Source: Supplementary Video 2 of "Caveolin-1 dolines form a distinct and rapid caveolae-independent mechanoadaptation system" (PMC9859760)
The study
The authors use mouse embryonic fibroblasts (MEFs) with or without the caveolar proteins caveolin-1 and PTRF (cavin-1), and several mechanical methods, to test what these proteins do in the response of the plasma membrane to force.

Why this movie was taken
It is an example of the magnetic tweezers method. Magnetic beads, 3 µm across and coated with fibronectin or concanavalin A, are left to attach to cells on fibronectin-coated glass. A magnet tip applies a pulsed force (1 nN, 1 Hz) to a bead on the cell surface; in the experiments force was applied for 2 or 3 min, and local stiffness was calculated from force and bead movement. Single panel, transmitted light (DIC), no fluorescence, 60× objective, 37 °C stage. The black shadow at the left is the tweezers tip. The methods give camera recording at 250 frames per second, but the time between frames in this file is not stated. The cell genotype and bead coating are not stated for this movie. No clock or scale bar.

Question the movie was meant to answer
How do a bead on the cell surface and its surroundings behave while a pulsed magnetic force is applied?

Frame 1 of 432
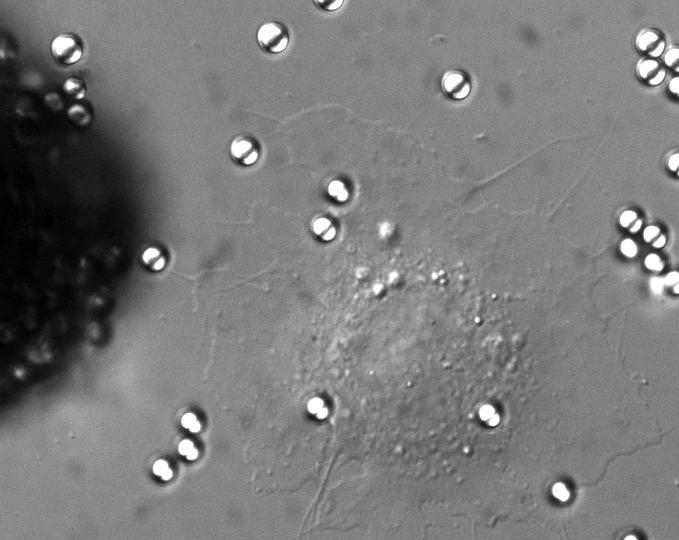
The system is a fibroblast whose plasma membrane, underlying actin cortex and adhesions share mechanical load. A fibronectin-coated bead binds integrins, which couple through talin and vinculin to actin; a concanavalin A bead binds surface sugars and grips the membrane with less specific links to the cortex. The coating here is not stated. Each magnetic pulse should therefore test how far the membrane and cortex give, how fully they recoil, and whether they stiffen with repeated pulling. Caveolae, the small membrane pits built by caveolin-1 and cavin-1, are known from other work to flatten under tension and release membrane, so their presence could change this response, though DIC cannot resolve them and the genotype is not given.

At the start, the cell is flat and well spread: organelles and vesicles crowd its thick central region, while a thin lamella extends outward to faint edges and slender fibres. Several beads lie over or beside the cell, others apparently on bare glass. The bead closest to the magnet tip sits at the end of a thin, branched process, probably a retraction fibre or narrow protrusion, and should feel the strongest pull because magnetic force falls steeply with distance. One frame cannot show whether force is already on.

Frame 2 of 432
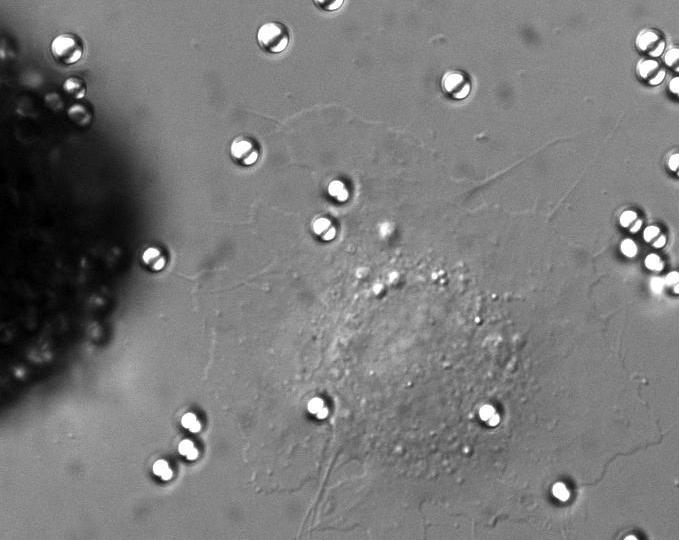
The cell and its beads stay in mechanical balance over this single frame step. The bead nearest the magnet tip has not moved measurably, and the thin process behind it keeps the same bend and branch points, with no sign of being drawn taut. The beads closer to the cell body, the lamella edge and the granules around the cell centre also hold their places.

This stillness fits a membrane and cortex between pulses or before the first one. It would also fit a bead held steadily while its anchorage balances the pull, so it does not yet say whether force is on, or whether the cell is stiff or soft. It does give a reference position: later movement of one bead toward the tip, without the same shift in its neighbours, would be a real local response of its attachment rather than stage drift.

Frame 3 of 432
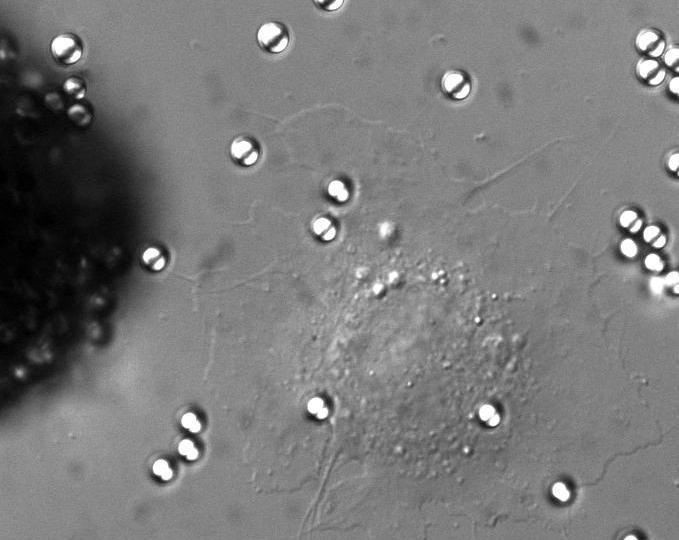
The cell and its attached beads still show no measurable mechanical response. The bead closest to the tip keeps its position relative to the other beads, and the branched process beside it keeps its bend, so neither the membrane attachment nor the process has been stretched. The granules around the cell centre also stay in place. The thinnest edges and fibres look slightly fainter or sharper in places, but they do not shift, so this is image flicker rather than retraction or ruffling.

A second still step means the cell's own processes, such as actin-driven edge movement and vesicle transport, are too slow to show over this interval. A later abrupt bead jump could therefore be put down to the magnet rather than to cell motility. The cell is probably between pulses or not yet being pulled, though a steady, balanced load remains possible. Stiffness cannot be judged without a displacement.

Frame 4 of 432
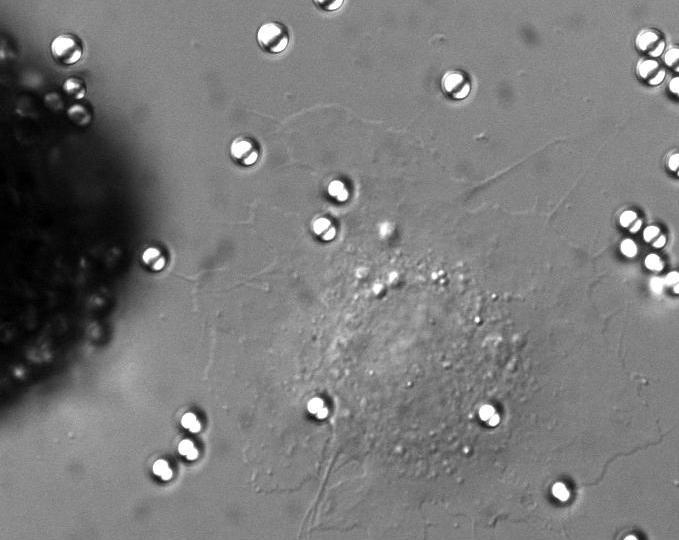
The cell again shows no measurable response. The bead nearest the magnet tip keeps its distance from both the tip and the neighbouring beads, and the thin branched process beside it keeps its kink and branch points. The anchorage holding that bead, whatever it is, has neither stretched nor slipped over this step. The granules around the nucleus and the beads over the cell body also hold still, so there is no sign of pull being passed into the interior. Slight changes in how clearly the faintest lamellar edges and fibres show come without displacement, so they are not evidence of ruffling or retraction.

Three still steps would fit a pause between pulses, or force not yet switched on. If the frames are closely spaced, they could all fall within one phase of a 1 Hz cycle, but the interval is unknown. Stiffness still cannot be inferred.

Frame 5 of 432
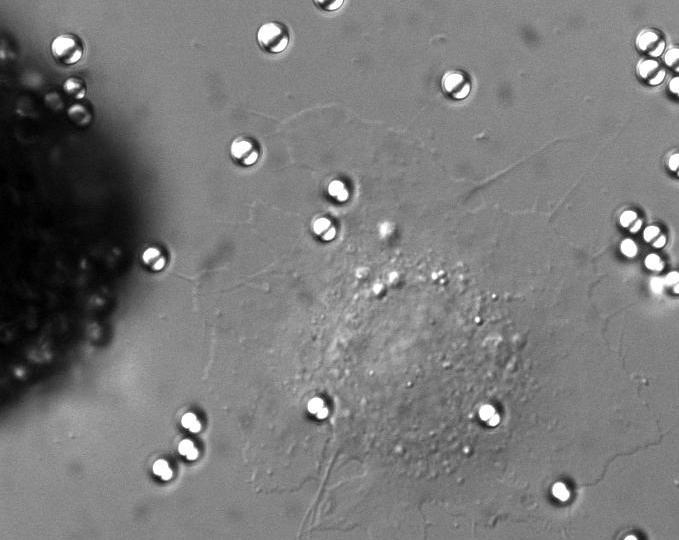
The cell and its attached beads remain in the same mechanical state: the bead nearest the magnet tip has not advanced, and the thin process beside it keeps its kink, so no pull has visibly straightened or lengthened it. Beads over the cell body and the granules around the nucleus also keep their spacing, which means there is no local yielding of the cortex and no strain reaching the interior. Some faint lamellar edges appear slightly more distinct, but they have not moved.

The main gain is a steadier baseline. Five matching frames show that bead position and cell shape vary very little when nothing obvious is happening, so even a small pulse-linked bead movement should stand out later. The cell is probably still unloaded or between pulses, but a constant pull balanced by firm anchorage would look the same, so neither stiffness nor any contribution from caveolae can be judged yet.

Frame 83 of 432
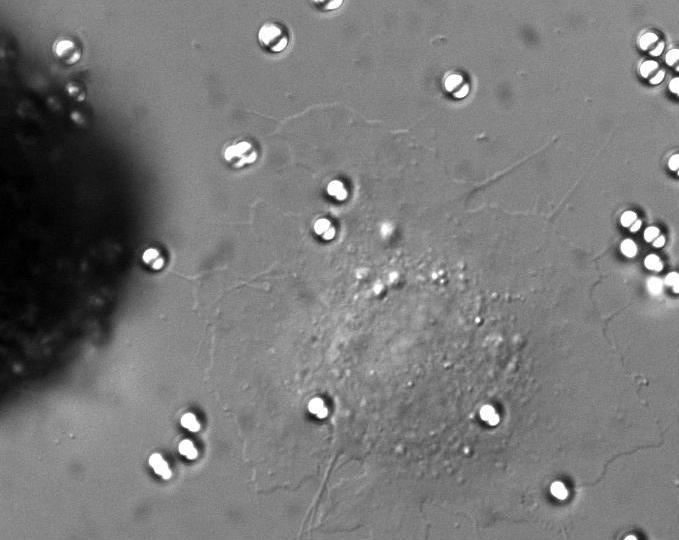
The magnet's first pull is caught at its onset. The bead just outside the arched lamella edge, still to within a few hundredths of its diameter until the previous frame, jumps toward the tip. It appears doubled because the recording mixes its two positions. The outermost bead of the trio beside the cell, apparently on bare glass, also smears toward the tip. Such abrupt, tip-directed moves after a long still stretch fit magnetic force rather than motility, and support the guess that earlier frames were unloaded.

The tip-nearest bead, the upper bead over the lamella and the bead at the far cell margin have so far moved only about 3% of their diameter, and beads over the cell body and the granules hold still. Since the frame catches only the start of the pull, it cannot yet rank firm and weak attachments.

The still stretch also gives a control for the cell itself. Before any bead moved, the thin process on the side away from the magnet lost most of its faint outer segment, probably by ordinary retraction. The periphery therefore remodels without force, so later changes of this kind need not be blamed on pulsing.

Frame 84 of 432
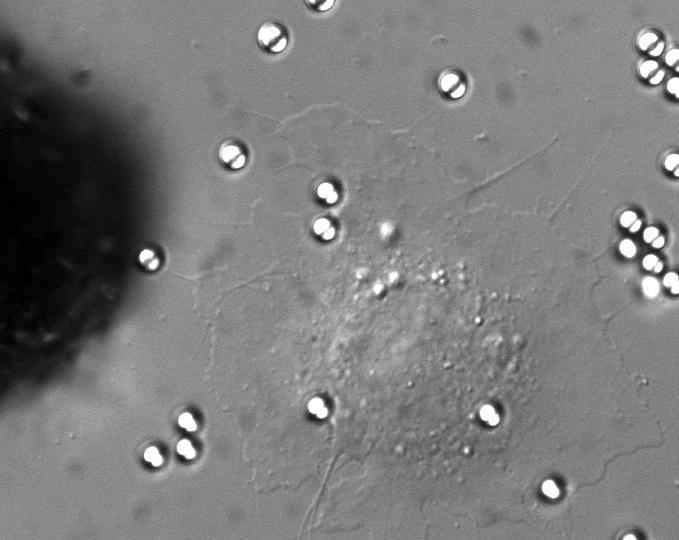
The pull now reaches beads on the cell. The upper bead of the pair between the arched edge and the cell centre moves toward the tip by over a third of its diameter, while its partner, less than two bead widths away, shifts by only about a hundredth. Nearby beads should feel similar force, so the difference probably lies in anchorage: the moving bead may hold compliant membrane or a loose contact, its neighbour a stiffer link to cortical actin. The bead sitting on the far lamella margin moves just as far as the upper bead although it is much farther from the magnet, so its contact is probably looser still.

The bead outside the arched edge completes its jump, the outermost trio bead advances, and small beads beside the tip vanish, probably captured by it. The tip-nearest bead moves by about a sixth of its diameter, but its thin process neither follows nor straightens, weakening my idea that the process anchors it. A lone bead on bare glass beyond the arched edge moves by a similar amount, a first sign that bead motion need not involve a cell.

Beads over the thick cell body and the granules hold still, so no strain is visible deep in the cell. Without recoil, elastic stretch cannot be separated from slipping.

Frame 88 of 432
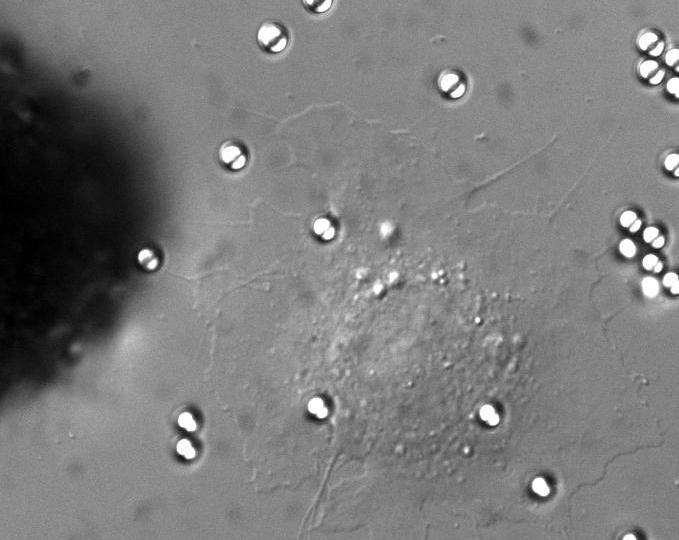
The bead contacts now show partial elastic recoil followed by rupture. The upper bead of the lamellar pair is held tipward, springs back by over a quarter of its diameter, about two thirds of the way, starts tipward again, and by the next frame is gone, probably captured by the tip. Its contact therefore stored elastic strain but also kept some stretch or slip before failing on the second pull. Its neighbour stays firm, supporting a difference in anchorage. The lamella shows no visible tear or lasting distortion, so the bond to the bead, or a small patch of membrane, probably failed rather than the cortex.

The outermost trio bead also recoils and is lost. The tip-nearest bead recoils almost completely and then returns further tipward than before, while the bead outside the arched edge recoils by less than half of its first jump. The far-margin bead recovers only about a quarter of its displacement and ends further tipward, which suggests viscous yielding or slipping bonds. The lone bead and the trio pair, all apparently on glass, recoil too, so recoil alone cannot measure membrane stiffness.

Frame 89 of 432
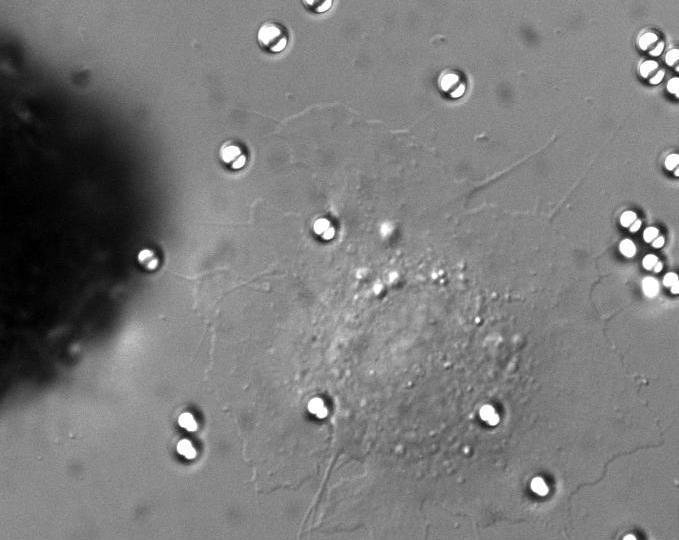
The cell's remaining bead contacts hold after the ruptures, with no visible knock-on failure. The surviving bead of the lamellar pair keeps its place beside the site of the lost one, and the lamella there shows no hole, fold or retracting edge. This supports my reading that the bead bond or a small patch of membrane failed, leaving the cortex intact, although a small membrane wound or its repair could not be seen in DIC.

The tip-nearest bead and the bead outside the arched edge stay within about a hundredth of their diameter, so this step falls within the pulled phase, with elastic stretch and force in balance. The two left from the trio ease back slightly. Only the far-margin bead still moves tipward, by about a twentieth of its diameter. That is small but well above the jitter of the still beads, so its contact keeps yielding under held force, probably through stretching membrane or bonds that slip and re-form. The granules deep in the cell remain still.

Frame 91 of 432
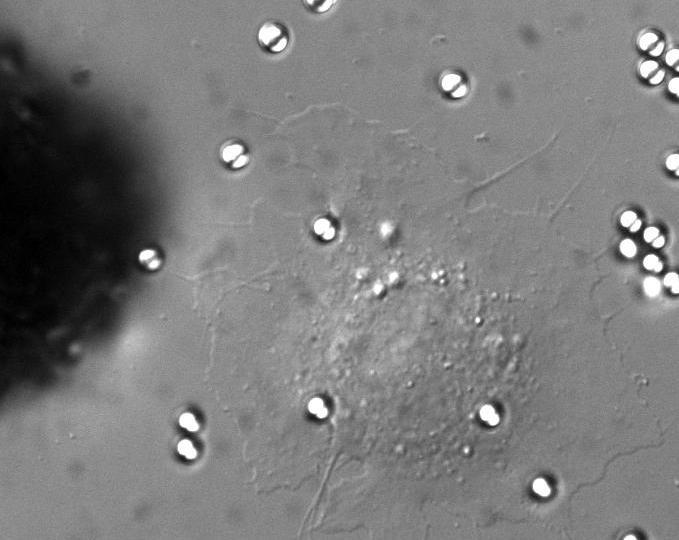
The bead contacts go through another recoil and reload cycle without failing. The tip-nearest bead springs back from the magnet by about a fifth of its diameter, then regains roughly two thirds of that distance. The bead outside the arched edge does the same by the same amount, and the remaining trio pair swings by about a tenth of a diameter. The reload is caught part-way, so the full return lies ahead. Much of each displacement is recoverable, as expected if the pull briefly drops and elastic links relax, though a thin, unresolved tether could do the same.

The far-margin bead behaves differently. It recoils by only about an eighth of its diameter and its relaxed position now lies about a fifth of a diameter further tipward than after the previous pull. Its contact therefore ratchets: each pull adds displacement that the pause does not recover, as expected for viscous yielding or bonds that slip and re-form. The thin process near the tip keeps its kink while the bead moves, again arguing that it is not the main anchor.

The beads over the thick cell body, the surviving lamellar bead and the granules barely move, suggesting stiffer anchorage or weaker force there. Without local force and timing, neither cortical stiffness nor stiffening can be read from this.

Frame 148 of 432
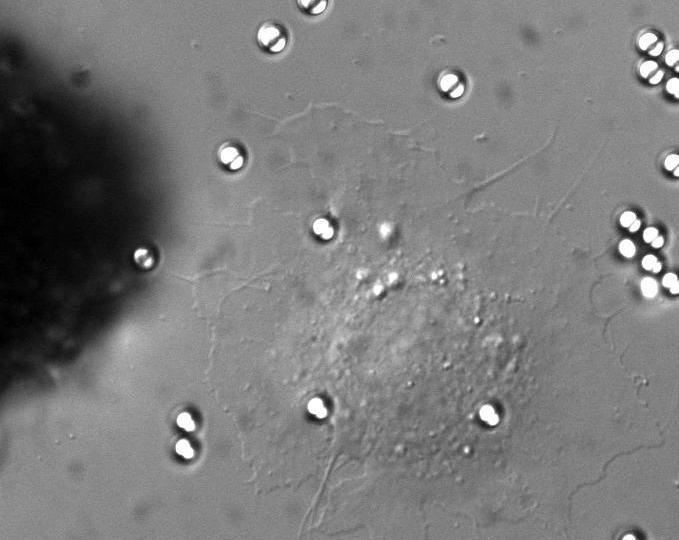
One bead contact on the cell fails by being dragged across its surface. With each pulse the bead from the far margin advances more than it recoils, first slowly and then in growing steps, until by frame 120 it has travelled about two and a half bead diameters (roughly 7.5 µm) over the lamella to lie beside a firmly held bead on the cell body. In the next frame it is gone, probably pulled to the tip. It still recoiled by about a fifth of its diameter late in the drag, so it probably kept an elastic membrane or bond link while its footing slipped; a weak, mobile attachment or a lengthening tether would do this. The lamella margin it left stays in place, without a visible tear.

The tip-nearest bead swings by about a sixth of its diameter, slightly less than at first, while its recoiled position has moved about a fifth of a diameter tipward. Slow creep now exceeds the swing of one pulse. The bead outside the arched edge swings by about a fifth and creeps much less.

The smaller swing is not by itself stiffening of a cell: the lone bead on bare glass has also lost almost half its swing. The surviving lamellar bead, the beads over the cell body and the granules keep their arrangement, suggesting firm local anchorage without spreading strain.

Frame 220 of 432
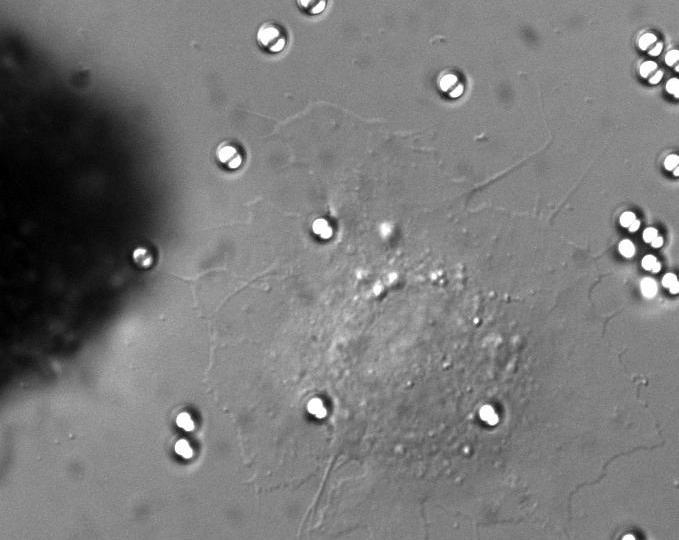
The bead contacts settle into a steadier response: no further bead is lost over many pulses. The bead outside the arched edge swings by a little under a quarter of its diameter. The tip-nearest bead moves by about a seventh, roughly a fifth less than when pulsing began, and still advances by a few hundredths of a diameter, so its creep has slowed but not stopped. In fibroblasts pulled this way, a falling bead swing is read as reinforcement of the integrin-actin link (PMC9747151). Here it could equally reflect a tether near its limit or a bead settling on glass, because this bead may not touch the cell body and a bead on bare glass also swings less than at first.

Slow remodelling of the cell periphery continues. The arched edge is smoother, the outer segment of the thin process on the side away from the magnet is bent back more sharply, and a fine fibre near the tip has swung about its base. The far process was already retracting before any force, so ordinary actin turnover and retraction are enough to explain this. The surviving lamellar bead and those over the cell body keep their places to within about a twentieth of a diameter, and the perinuclear granules show no clear lasting strain.

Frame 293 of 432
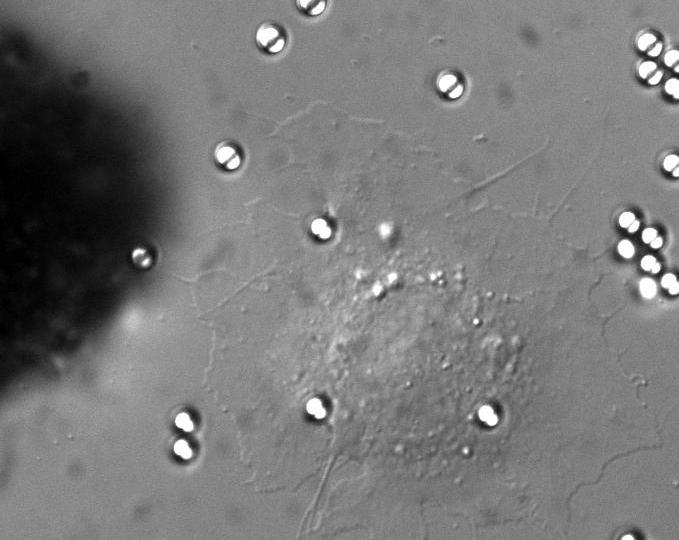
The surviving bead contacts now diverge slowly. None of the beads still in view has been lost, but the bead outside the arched edge swings by just over a quarter of its diameter, nearly a tenth more than in the previous interval and about a quarter more than when pulsing began. Its pulled position also lies slightly further tipward after allowing for the drift shared with the background. Its link is therefore gradually loosening, or feeling more force as the bead moves closer to the magnet. The tip-nearest bead does the opposite: its swing is a little smaller, about a seventh, and it still creeps by a few hundredths of a diameter. The beads on the thick cell body and the perinuclear granules show no clear response.

The thin periphery keeps changing. Near the tip, a curved branch has straightened, as expected if it has come under tension or lost a side adhesion. On the side away from the magnet, the process still ends in a bent, fainter outer segment. These slow changes probably reflect adhesion release and shifting tension in retraction fibres. Since the far process also changed before any force, they need not be caused by pulsing.

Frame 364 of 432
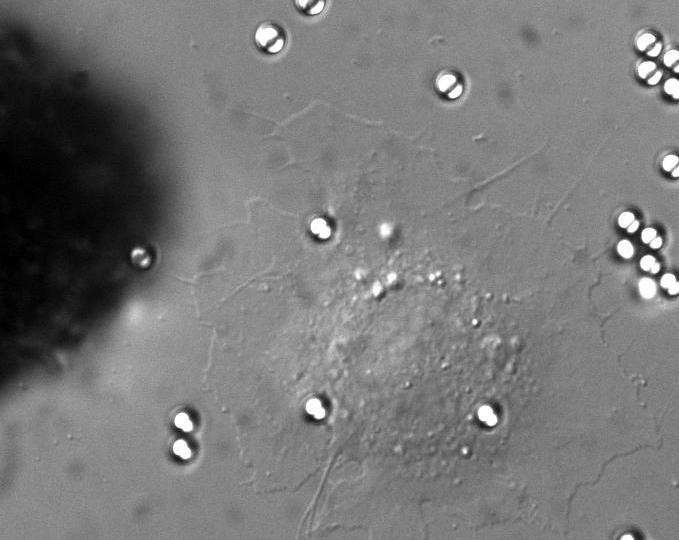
A bead contact fails late in the pulsing, after loosening first. The bead outside the arched edge keeps enlarging its swing, to about 0.28 of its diameter, roughly a third more than at the start, and then disappears between frames 348 and 349, early in a pull; it was probably captured by the tip. About ten pulses earlier it recoiled only half-way for three successive cycles and then resumed its full swing, as if the bead had caught on a second contact that later let go. Bonds opening and re-forming one by one until too few remain would explain the sequence, though a chance rupture remains possible. This corrects my view that the weak links all failed early. The arched edge beside it is not torn or drawn out, and the bead may have been on glass, so its loss says little about the cell.

The tip-nearest bead still swings by about a seventh of its diameter with little further creep. The surviving lamellar bead, those over the cell body and the granules stay in place.

The thin periphery keeps remodelling: the curve of membrane at the base of the far process has rounded into a small loop, and another small ring lies at the base of the lower fibres. These are probably slow membrane and actin rearrangements, not clearly caused by pulsing.

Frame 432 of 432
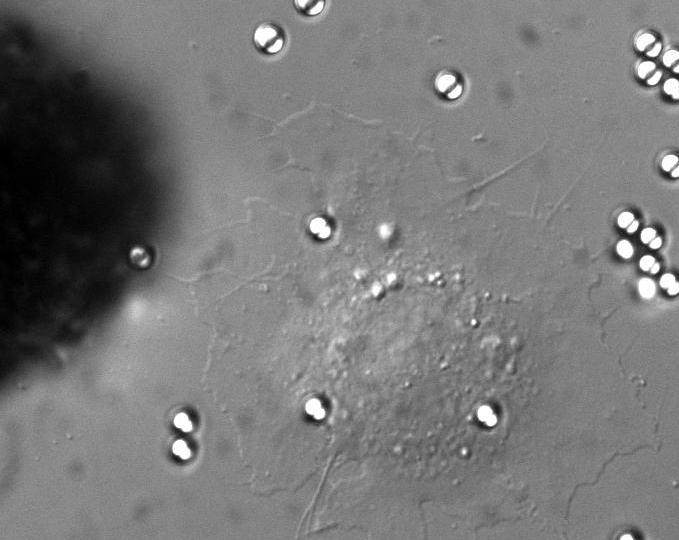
The surviving bead contacts complete the pulsing without further loss. The tip-nearest bead springs back by about a seventh of its diameter in one frame step, stays recoiled for one more frame, then returns tipward in a single step to where it was. Its link is therefore mostly elastic within a pulse, with only slight creep left between pulses. The remaining pair from the trio swings by a similar amount although it appears to lie on bare glass. Reversible bead motion therefore does not by itself report cell membrane, and my earlier view that this pair shifts only a little understated it.

The surviving lamellar bead now swings by about a sixtieth of its diameter and the beads over the cell body by far less, close to the faint sway of the granules around them. Weak force alone does not explain this, because the beads of the distant cluster, farther from the magnet, swing more than those on the cell body. Firm anchorage to a stiff cortex, or partial engulfment by the cell, is more likely. The loop beside the far process is a little smaller but still open, and the fine fibres near the tip have not advanced.

Overall, the cell remains spread, with no visible tearing. Stiffening and any role of caveolae cannot be judged without measured force and a genotype comparison.

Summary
A fibroblast resists pulling on a surface bead through the bead's bonds, the plasma membrane and the actin cortex, which is itself held by adhesions. Until frame 82 the beads were still, so the system was almost certainly unloaded, although the thin periphery was already remodelling. At frames 83–84 several beads jumped toward the magnet. By frame 88 one lamellar bead had recoiled and detached and the outermost trio bead was lost. The far-margin bead was dragged about two and a half bead diameters across the cell and released between frames 120 and 121; the bead outside the arched edge was lost between frames 348 and 349.

Bead motion repeats every four frames to the end, in about 87 cycles. If each is one 1 Hz pulse, the baseline lasted about 20 s and pulsing about 87 s, though sparse sampling could mislead. The tip-nearest bead recoiled in each cycle while its relaxed position crept tipward by about a third of its diameter, mostly before frame 220, and its swing fell by about a fifth. Beads over the thick cell body barely moved. The cell stayed spread.

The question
The movie answers this partly. Beads respond to the pulses with abrupt tipward movement, partial to nearly full recoil, slow creep and occasional detachment (onset, 83–84; recoil and rupture, 84–88; ratcheting drag, 84–120; loosening and release, 220–349; late cycles, 432). The surrounding cell shows no visible tear. Its granules move with the pulses by well under a hundredth of a bead diameter, no more than the background sway, so any strain is local or below DIC resolution.

Most of the clearest cycling beads lie at or beyond the cell margin, and beads on bare glass also cycle, so bead movement is not always membrane deformation. A falling swing is read as reinforcement in such experiments (PMC9747151), but a lone bead on glass lost more than half its swing too. Local force, genotype and coating are missing. The movie therefore shows the method working, but cannot measure stiffness, show stiffening or reveal what caveolae do.

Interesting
1. Beads on one cell behaved very differently: one lamellar bead detached by frame 88, its neighbour held to the end, and the far-margin bead slid about 7.5 µm in accelerating steps while still recoiling. Anchorage to the cortex may be patchy, or the beads may differ in magnetic content or contact area. The difference is clear; its cause is not. Image talin, actin and a membrane dye beneath beads of calibrated force.

2. The bead outside the arched edge increased its swing by about a third, recoiled only half-way for three cycles (frames 302–311), and was lost at 348–349. Its bonds may fatigue and re-form under cyclic load, though one bead cannot exclude chance or rising force near the magnet, and it may be on glass. Compare bead lifetimes under pulsed and constant force, on cells and on bare coated glass.

3. A small streak persists beside the surviving lamellar bead, at the lost bead's site (frames 88–432). A bright spot between the two beads was there before force, so at least part of it is probably a structure the bead had hidden; a membrane or cortical remnant is also possible. Confidence is low. A membrane dye, an actin reporter and a wound-entry dye would distinguish these.

